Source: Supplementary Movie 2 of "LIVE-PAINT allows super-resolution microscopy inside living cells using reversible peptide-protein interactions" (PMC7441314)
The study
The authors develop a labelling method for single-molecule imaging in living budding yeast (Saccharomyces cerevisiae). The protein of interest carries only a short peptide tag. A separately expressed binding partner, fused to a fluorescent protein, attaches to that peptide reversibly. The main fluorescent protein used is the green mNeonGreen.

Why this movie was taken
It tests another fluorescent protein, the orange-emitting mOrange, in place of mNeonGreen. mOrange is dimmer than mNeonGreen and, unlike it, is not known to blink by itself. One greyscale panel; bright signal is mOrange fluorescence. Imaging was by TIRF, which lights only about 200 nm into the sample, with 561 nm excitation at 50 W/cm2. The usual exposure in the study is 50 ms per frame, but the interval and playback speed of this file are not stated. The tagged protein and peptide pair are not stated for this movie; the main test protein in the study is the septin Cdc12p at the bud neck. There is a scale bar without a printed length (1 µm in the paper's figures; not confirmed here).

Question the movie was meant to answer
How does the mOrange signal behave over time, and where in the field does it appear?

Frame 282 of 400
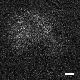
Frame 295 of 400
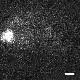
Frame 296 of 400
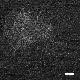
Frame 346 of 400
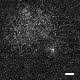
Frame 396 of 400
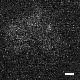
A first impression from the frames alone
A spot in the lobe switches on and off at nearly one place, late in the movie and away from the neck. Seen: a compact spot is on at 335 to 338, off at 339 and 340, on at 341 and 342, off at 343, on at 344, and on but slightly displaced at 346, at three to five times its usual local brightness. It is among the strongest compact signals of the late movie, after most of the pool has bleached, so its fluorophores probably came from a protected or deeper reservoir. Inference: it could be repeated binding to a small cluster of tagged protein in the bud, a vesicle or aggregate bobbing in and out of the thin TIRF layer, or unexpected mOrange photoswitching. The brightness favours several copies acting together, which fits one moving body better than independent single bindings.

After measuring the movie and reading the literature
A fixed spot in the bud flickers briefly
In one yeast cell, one point in the bud lights up three times within ten frames at nearly the same place; flicker of one or a few held fluorescent proteins is the likeliest but untested cause, and the paper prints one of these very frames as a "representative blink".

In this one budding yeast cell the orange label should settle mainly on septins at the bud neck. The first reader noticed a spot in the bud that comes and goes late in the movie. It is real. A disc at x 49, y 46.5, about 1.3 scale bars from the lower neck site, is bright in frames 335-338, dark in 339-340, bright in 341-342, dark in 343, bright in 344, then dark. These 7 of 400 frames are the only ones above four noise SD there. Frame 346, which the first reader included, is almost half a scale bar away, so I leave it out. Shuffled timing gives three periods at one place with p about 0.01.

The cause is untested: there is no directly fused, peptide-free or two-depth control. The first reader favoured one moving body with several copies. Brightness and sharp-frame width fall among other blinks, so several copies are not required. Movement is less easily dismissed. Two frames are smeared, the spot shifts by about 1 pixel (about 3 SE) between first and later bursts, and the on-levels are equal only if noise is taken as 13 or more (p 0.18; 0.02 at 10; 0.0007 at 8).

My best reading, about 45% and inferred, is that one or a few held mOrange molecules flicker and then bleach. The pair is SYNZIP17-SYNZIP18 on Cdc12p. The rebuttal quotes release rates of 0.01-0.1 per second for similar coiled coils; gaps of one or two frames, 50-100 ms if exposure equals interval, are too short for repeated release and rebinding at those rates. A small cluster with weak or non-specific binding (22%) would explain the shift too.

It is also rare. Three on-runs in ten frames pass a strict cut at 1 site in this movie (2 at a looser cut) and at 3 sites in the mKO movie, two of them off the neck but less clean. I therefore claim nothing about mOrange in general.

The spot is already in print. The fourth mOrange panel of Supplementary Fig. 1 matches frame 342, and its super-resolution panel marks the site. Bud localisations are common in Fig. 2. The paper calls off-neck events non-specific and reads blinks as binding (Fig. 1c), with mOrange as key evidence in the rebuttal. What it leaves out, in the parts I read, is the rapid repeat at one place. Dark-state flicker of related red proteins is known, on much shorter times (PMC3821618). The finding is a reasonable prompt for a control, of modest interest.

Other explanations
(1) Repeated binding to a small cluster of tagged Cdc12p or a non-specific site, about 22%. For: near-fixed place; a cluster of about 0.1 scale bar would explain both the y shift and unequal levels; it is how the paper reads blinks (Fig. 1c). Against: gaps far shorter than the cited coiled-coil kinetics, so it needs weak or non-specific binding, or several binding places.
(2) One body, perhaps with several copies, moving in and out of the thin light layer (first reader's favourite), about 18%. For: smeared 335 and 338, weak displaced signals at 334 and 346, 1 px shift, levels graded if noise is low. Against: full loss and return from one frame to the next with sideways return to within about 1 px; brightness not exceptional. Not excluded.
(3) Unrelated molecules at the same place by chance, about 12%. For: p is only about 0.01 and the site was picked after looking. Against: nothing else above 4 SD there in 400 frames.
(4) Noise or compression artefact, under 3%. Against: z up to 8.7, and frame 342 is printed in Supp. Fig. 1.

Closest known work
PMC7441314 (opened; source, nearest): prints frame 342 and plots the site; left as new is only the three-period time course at that one site.
PMC3821618 (opened in passages; nearest outside the source): red fluorescent proteins flicker through reversible dark states. Same kind of process; differs in proteins (mOrange only in a reference context, not tested in the passages returned) and in time scale (sub-millisecond to about 2 ms). It cites Hendrix 2008 (single-molecule dark states) and Burnette 2011 (blinking-assisted imaging), neither opened.
PMC7536177 (abstract only): PALM fluorophores blink repeatedly at one spot, cycles of seconds; different fluorophores.
PMC12982735 (abstract only): binding kinetics used to remove non-specific sites in DNA-PAINT; different probe.
PMC11761688 (opened in passages) and PMC10683072 (opened; words sought not found): later peptide-PAINT papers, nothing on mOrange flicker.
PMC2853173 was tried and is not in the open collection.

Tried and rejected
Frame duplication and frame-wide flashes: none. Frame 346 as the same spot: rejected, 4.2 px away. A long-lived hot site: rejected, only one other detection within 2.5 px, frame 135. Brightness as proof of many copies: rejected. A protected reservoir: not needed, since about 40-50% of diffuse signal above background remains in mother and lobe. A firm two-level claim: withdrawn, it depends on the noise assumed. A firm fixed-position claim: narrowed to within about 1 px. General flicker of mOrange in this movie: not shown, 1 strict site (2 at a looser cut) among 51 detections. The second site near frame 82 is faint by eye. mKO as a clean replicate: only partly.

